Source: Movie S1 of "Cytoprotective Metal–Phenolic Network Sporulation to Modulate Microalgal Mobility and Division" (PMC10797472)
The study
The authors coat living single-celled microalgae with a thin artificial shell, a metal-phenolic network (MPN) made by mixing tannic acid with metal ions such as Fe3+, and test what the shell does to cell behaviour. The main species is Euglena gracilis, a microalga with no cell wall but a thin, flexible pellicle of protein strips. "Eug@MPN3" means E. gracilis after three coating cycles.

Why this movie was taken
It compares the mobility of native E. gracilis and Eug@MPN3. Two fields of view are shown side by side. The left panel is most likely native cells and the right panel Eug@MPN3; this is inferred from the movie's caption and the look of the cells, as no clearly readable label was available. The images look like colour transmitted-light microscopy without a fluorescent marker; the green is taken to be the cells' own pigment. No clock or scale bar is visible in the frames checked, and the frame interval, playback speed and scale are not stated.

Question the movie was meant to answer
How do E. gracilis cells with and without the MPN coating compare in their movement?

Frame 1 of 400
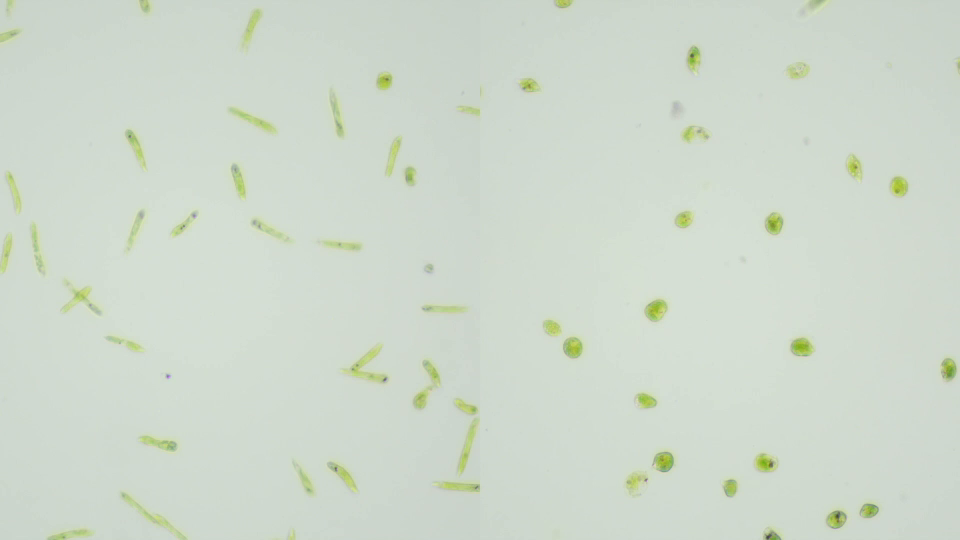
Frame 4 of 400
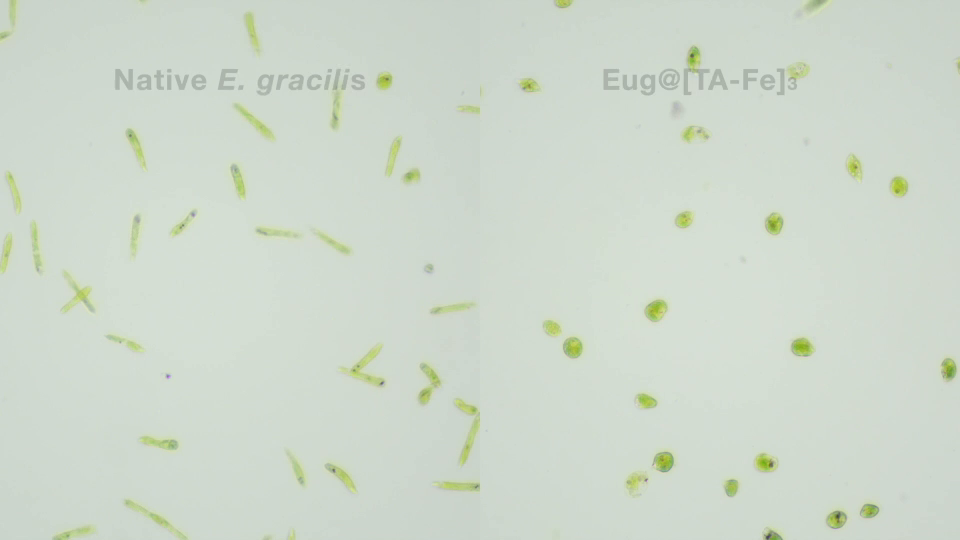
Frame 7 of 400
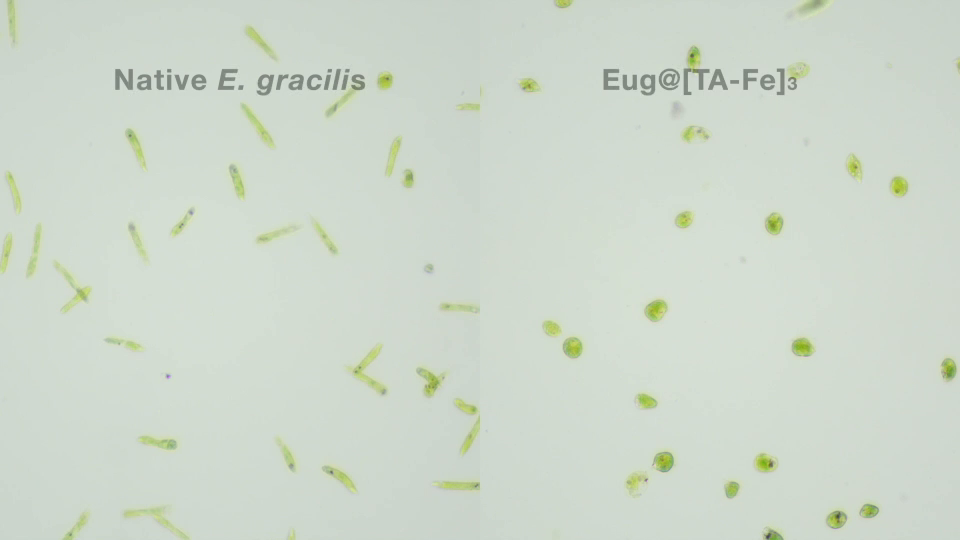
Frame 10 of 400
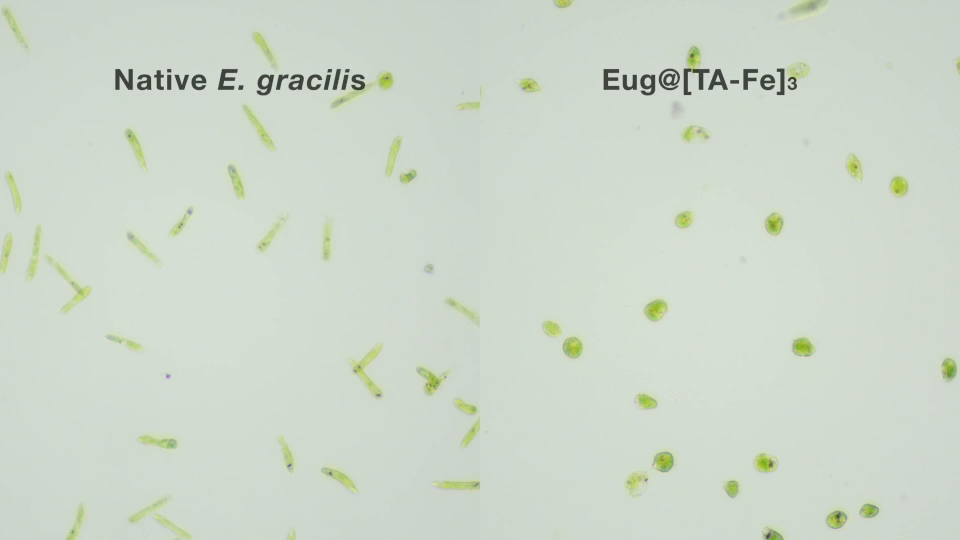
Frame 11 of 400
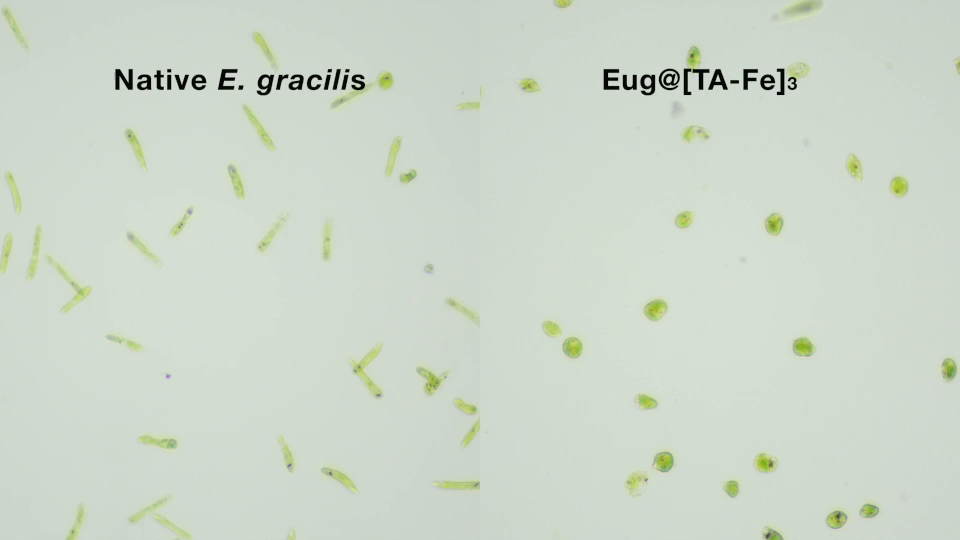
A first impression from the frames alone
One coated cell goes from rest to wandering to directed, quickening travel, as if motility were returning. Seen: the cell lies nearly still and in focus until about frame 58, lifts out of focus and wanders with reversals until about 250, then travels on a sustained heading from about 287 to 391, covering more ground per frame late than early. Its narrow process leads and swings, and neighbours stay put. The notes call this weak self-propulsion; the new point is the ordered sequence of rest, detachment, wandering and directed swimming. Inference: a flagellum may be regaining its beat or regrowing, or the cell may be freeing itself from a loosened or incomplete shell. If so, the deficit is reversible within one clip without added acid or other trigger. Flow at its depth is the main alternative.

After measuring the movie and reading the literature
One coated alga spins, then swims straight
In a field of shell-coated Euglena, one cell of 16 tracked, first taken to be resting, is already turning in place; it drifts out of focus, loops about and finally swims straight, which looks more like an incompletely silenced cell changing its way of swimming than motility coming back.

Does one shell-coated Euglena regain motility during the clip? The needed tests, a resolved flagellum, a labelled shell and tracers at known depth, cannot be run on this movie, so cause stays open. What can be measured speaks for a change of swimming mode, not a recovery, in 1 cell of 16 tracked.

The late run is real. From frame 287 the cell travels at 1.0-1.3 px/frame with straightness 0.83-0.93. Its largest 60-frame displacement is 79 px; the other 15 objects reach 1.0-11.6 px.

The early part was misread. In frames 1-58 the cell turns nearly on the spot, its process sweeping round. Its image changes more than that of any of the 15 others, and its speed is 0.31 against 0.01-0.10 px/frame. Focus is lost near frame 100, after wandering has begun.

Nor does it quicken steadily. Speed reaches 1.20 px/frame at frames 101-125, falls to 0.66, then climbs to 1.41. Turning does not build up before the run and net turning vanishes during it, while the process leads and a 28-31 frame wobble remains. Measurements against me: speed correlates with time (+0.76), the slowest stretch is first and the fastest last, the turn count depends on smoothing, and the period shortens to 15-19 frames mid-clip. Tilt may also hide some mid-clip speed.

Flow is unlikely: five specks drift at about 0.1 px/frame or less on average and none follows the run, but their depth is unknown. Stage and focus change are excluded by still, sharp neighbours.

One other cell of the 16 spins with a 28-frame period in about frames 100-240, then stops, so activity can come and go. An elongated cell outside the 16 crosses the top of the field.

The paper states that motion ceased after coating and that coated cells showed minimal mobility. Figure 4c shows still cells, Figure 4b and 4d a small untreated fraction with lost shells; Figures 2 and 3 show no motility. These movers are not described. The nearest paper I opened, PMC11588070, establishes switching between spinning and swimming in naked Euglena. What remains new is one coated cell doing something similar without a trigger.

Both other movies involve acid and are not fair tests. This is a modest correction: in this field a few coated cells are not silenced. Long films of many cells with labelled shells and resolved flagella would show whether shell loss precedes the run.

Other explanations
1) Motility returning (beat recovering, or shell failing): about 15%. For: slowest first, fastest last. Against: already turning in frames 1-58; speed falls by almost half mid-clip; the body stays compact, unlike acid-released cells. Flagellar regrowth is the weakest form, since a thin process is already visible at frames 16-32 and 104. Shell state: untested. 2) Tilt or projection as main cause of the mid-clip slow phase: about 12%; it can combine with the best explanation. For: the process is short in projection (about 1-8 px) at frames 170-250 and 6-18 px after 287. 3) Flow at its depth: about 3%. Against: five specks drift by about 0-0.1 px/frame on average, none to the right at speed, while the late run is 1.3 px/frame to the right; the nearest speck moves mostly downwards, up to about 0.2 for short spans. Speck depth is unknown, so the test is partial. 4) Stage or focus change: excluded; neighbours stay sharp and in place. 5) Repeated or spliced frames: only two near-identical steps in the coated panel and no jump in the track.

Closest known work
Nearest: PMC11588070 (opened, passages): E. gracilis switches between swimming and turning beats, giving localised spinning and return to swimming. Same: spinning and forward swimming. Differs: naked cells, controlled light. Left as new: only that one shell-coated cell does something similar without a trigger. PMC10797472 (source, opened): coating stops motion and acid restores it; no untreated movers reported. PMC9986316 (opened, passages): native E. gracilis are faster on straighter paths; same relation, uncoated. PMC9683786 (opened, passages): stop, tumble and run states in single algae; other species, uncoated. PMC7435244 (opened, passages): softly coated Chlamydomonas swim more slowly (56 against 109 um/s); other alga and coat. PMC8537169 (not opened, abstract only): flagellum regrowth in dividing E. gracilis. PMC8075587 (not opened, abstract only): Euglena beat mechanics.

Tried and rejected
A constant turning rate, claimed in my first draft, is withdrawn: it holds at sigma 1.5-2.5 but not at 4 or 6. My draft's '4-20 times its neighbours' is replaced by the measured values. First tracking script ran out of memory. One of six specks was captured by a cell and discarded. Native tracking gave a median of 0.36 px/frame, but fast tracks break and about 43% of the left panel's frame steps are near static, so it is not used to compare coated with native speed. Figure 4c could not be matched for scale and time, so no um/s is given. Movie 2 linking was too poor to count movers. Searches for spontaneous escape from metal-phenolic shells found no match.

